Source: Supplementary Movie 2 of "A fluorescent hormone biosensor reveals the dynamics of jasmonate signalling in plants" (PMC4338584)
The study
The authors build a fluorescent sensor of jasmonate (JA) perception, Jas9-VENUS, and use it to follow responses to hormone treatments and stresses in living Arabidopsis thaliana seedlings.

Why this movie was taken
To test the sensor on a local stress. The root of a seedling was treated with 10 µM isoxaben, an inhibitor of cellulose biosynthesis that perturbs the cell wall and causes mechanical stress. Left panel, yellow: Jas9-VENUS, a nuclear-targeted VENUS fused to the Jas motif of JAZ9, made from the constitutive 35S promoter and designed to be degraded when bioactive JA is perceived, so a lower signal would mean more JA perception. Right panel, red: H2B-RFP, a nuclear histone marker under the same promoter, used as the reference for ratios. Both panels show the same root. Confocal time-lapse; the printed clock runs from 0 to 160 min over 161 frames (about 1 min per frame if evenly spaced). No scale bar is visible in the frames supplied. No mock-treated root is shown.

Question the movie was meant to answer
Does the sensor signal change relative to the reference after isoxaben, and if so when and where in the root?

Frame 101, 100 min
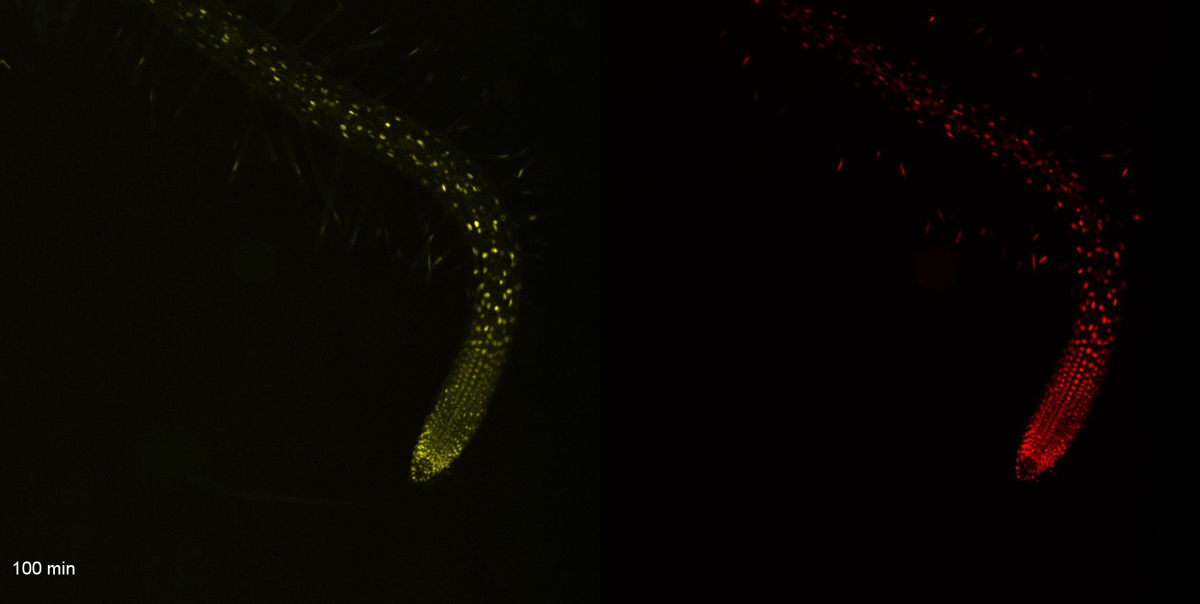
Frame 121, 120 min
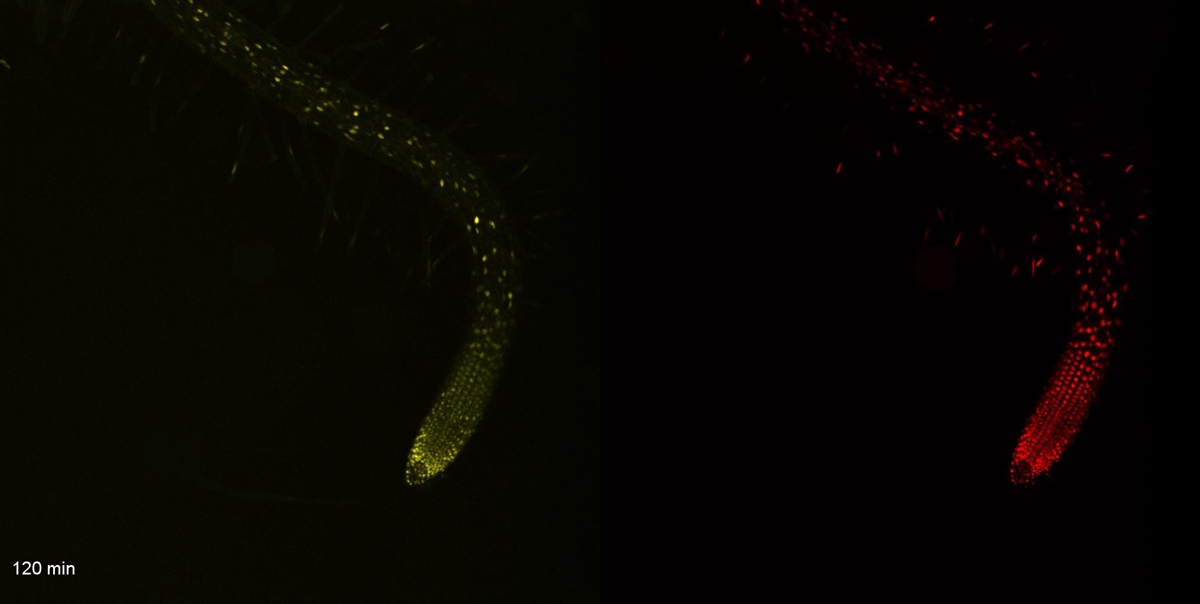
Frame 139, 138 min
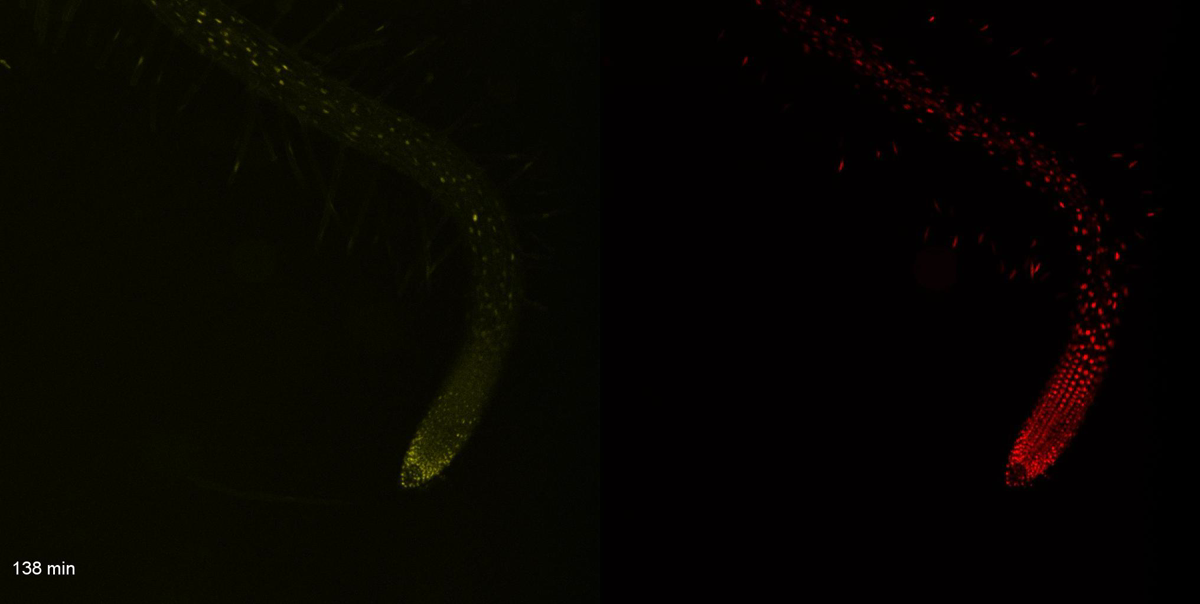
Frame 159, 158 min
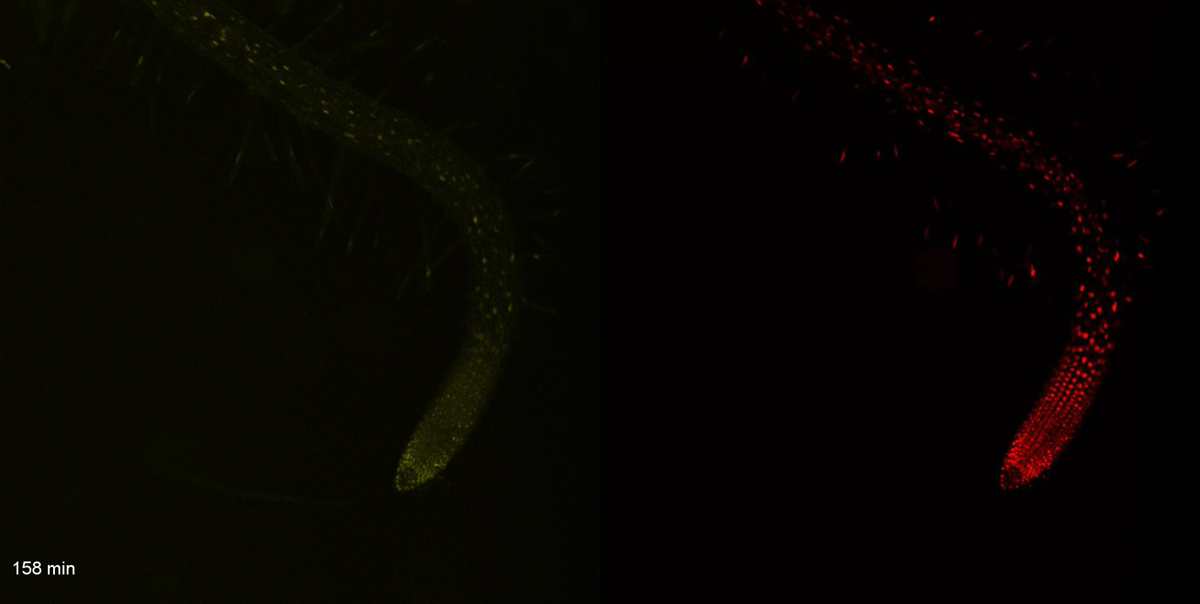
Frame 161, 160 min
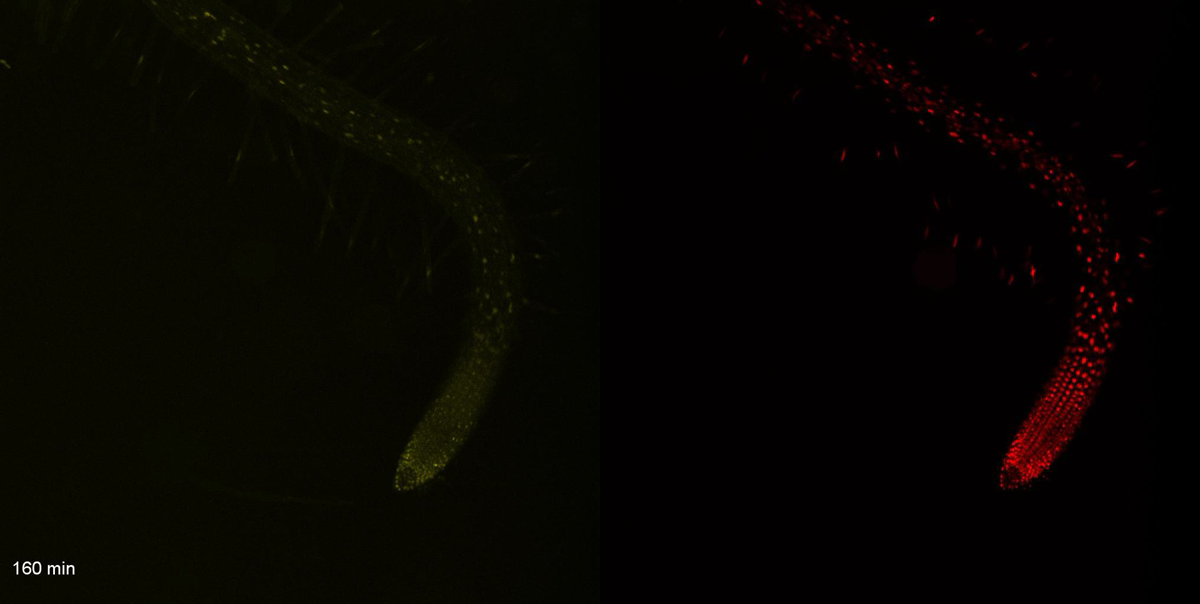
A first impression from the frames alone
Sensor loss spreads both ways from the growth zone, faster shootward than tipward. Frames: Jas9-VENUS fades first from the meristem shoulder to the bend. The zone just above the bend follows within minutes. Within the meristem, nuclei about three root widths from the tip halve near 122 min, those about one and a half widths away near 138 min, and the tip near 145 min, while H2B-RFP stays strong. Knowledge: JA, JA-Ile and precursors such as OPDA can move between cells, and tissues differ in JA synthesis and COI1 machinery. Inference: a mobile hormone or precursor may meet a barrier or sink in the meristem, or each zone may start its own synthesis after its own delay. A travelling signal and a set of local timers would look alike here.

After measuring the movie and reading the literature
Hormone sensor fades outward from root growth zone
In one root given a wall-damaging drug, a jasmonate sensor fades almost together over a stretch about six root widths long and then later toward both the tip and the older root; the paper had already reported the start and the spread, and what causes the delay was not tested.

What is missing comes first. This is one root, no other opened movie repeats isoxaben or shows a tip, and nothing here tests whether a signal moves.

Isoxaben stops cellulose synthesis and stresses growing walls, and roots respond by making jasmonate. Here the jasmonate sensor stays bright for nearly two hours and then disappears in a spatial order. The first reader saw it spread both ways from the growth zone, faster toward the shoot.

I followed 173 nuclei by their histone marker. The order is real. Between about three and nine root widths from the tip, 51 of 59 timed nuclei lose half their sensor ratio between 116 and 124 minutes. Near the tip 31 of 31 timed nuclei are later than that, and far up the root 19 of 19; another seven on each side never reach half. The histone marker stays stable, few pixels clip, and bright and dim nuclei behave alike.

The claim of faster shootward spread does not hold as stated. A flat zone with two arms fits better than a single origin in six of six timing measures, and the arm slopes do not differ measurably, although the intervals are wide. The apparent head start is the broad near-synchronous zone reaching far up the root.

Why the arms lag is open. Loss also slows with distance, and the shootward arm lies in root that hardly grows, which mildly favours something leaving a broad source. But weak coronatine also gives late, slow loss with no travel, so graded production in place would look the same. Uneven readout is a fair rival near the tip: the authors' COI1 map is brightest in elongating epidermis, and even bath coronatine clears a little unevenly.

The core is in print. The authors state that loss starts in the elongation zone around 110 minutes and then moves to neighbouring regions; Figure 2e plots four regions from bend to tip with similar times and Figure 2d a flat mock. The root above the bend and the width of the synchronous zone are not plotted. Figure 3 shows a different order after wounding. A salt study with another JAZ sensor maps responding zones without a front in the passages read.

A sound observation, mostly reported already. The deciding test is isoxaben or jasmonate on the elongation zone alone, in wild type and aos, with coronatine on a whole tip as the readout control.

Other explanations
1. Zone-by-zone production with its own delay or strength, no movement. About 32%. For: the earliest zone overlaps the growing zone; the coronatine dose curves show that weaker dose alone gives late, slow loss. Against: late loss also in non-growing root. Not separable here.
2. Uneven sensor readout (COI1, sensor turnover, conversion, drug access). About 20% as main cause. For: Supplementary Fig 4 shows COI1-VENUS brighter in elongating epidermis than in the meristem interior, which the authors also note as slightly higher and which would favour early loss in the elongation zone; coronatine clearance is itself slightly uneven; no movie tests the tip. Against: the text calls COI1 homogeneous in most cell types; it does not obviously explain the late older root; amplitude-normalised times are still late.
3. Imaging artefact, about 3%. Against: stable RFP, same slopes in dim and bright nuclei, little clipping, flat mock.
A meristem barrier or sink is not required, since the tipward arm is not detectably slower than the shootward one, but it is not excluded.

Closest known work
PMC4338584 (source, opened) is nearest: same root, loss starting in the elongation zone and moving to neighbouring regions, four-region timing. Left as new: the single-nucleus map, the measured shootward arm and the broad near-synchronous zone.
PMC5301928 (opened at passages): 35S::JAZ1-GUS falls under salt in the meristem and the stele of the differentiation zone; different stress, fixed time point, no front.
PMC6994178 (opened at passages): isoxaben gives root ROS within 30 min and jasmonate measured at 7 h in whole seedlings; no spatial jasmonate timing.
PMC7618880 (opened at passages): review of THESEUS1, isoxaben and jasmonate; no spread in the passages read.
PMC12187931 (abstract only): laser wounding, calcium waves and ethylene/JA crosstalk in roots; different trigger.
From memory, not found in the searches: jasmonate in cellulose-deficient roots through turgor-driven compression, and shoot-to-root movement of precursors; leads only.

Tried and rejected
Rejected: bleaching or focus; starting brightness; clipping; repeated frames; a point origin (V worse in 6 of 6 measures); a faster shootward front (not supported in any measure).
Went against my reading: arm-slope ratios range 0.73-1.40 with wide intervals, so equal speed is not established; raw VENUS half-loss gives the tip arm 1.4 times as steep, interval 0.83-1.88, the direction the reader claimed; 8 of 59 floor nuclei lie outside 116-124 min; simple line fits over 180-400 px gave a small slope (0.019 min/px, 0.003-0.046), not seen over 148-440 px with a check's bounds (-0.010 to 0.020), and 20%-loss time rose with distance over 300-420 px (rho 0.49, p = 0.024); sideways offset matters in one of five bins (120-200 px, rho 0.46); coronatine clearance is slightly uneven.
Limits: the automatic centreline failed, so a fixed hand-placed one was used, though the tip moved about 15 px between frames 101 and 161. Nuclei that never reach half are left out of the timing fits (21 of 173).
Cannot be run here: local treatment, isoxaben in coi1-1 or aos, coronatine on a whole root tip.

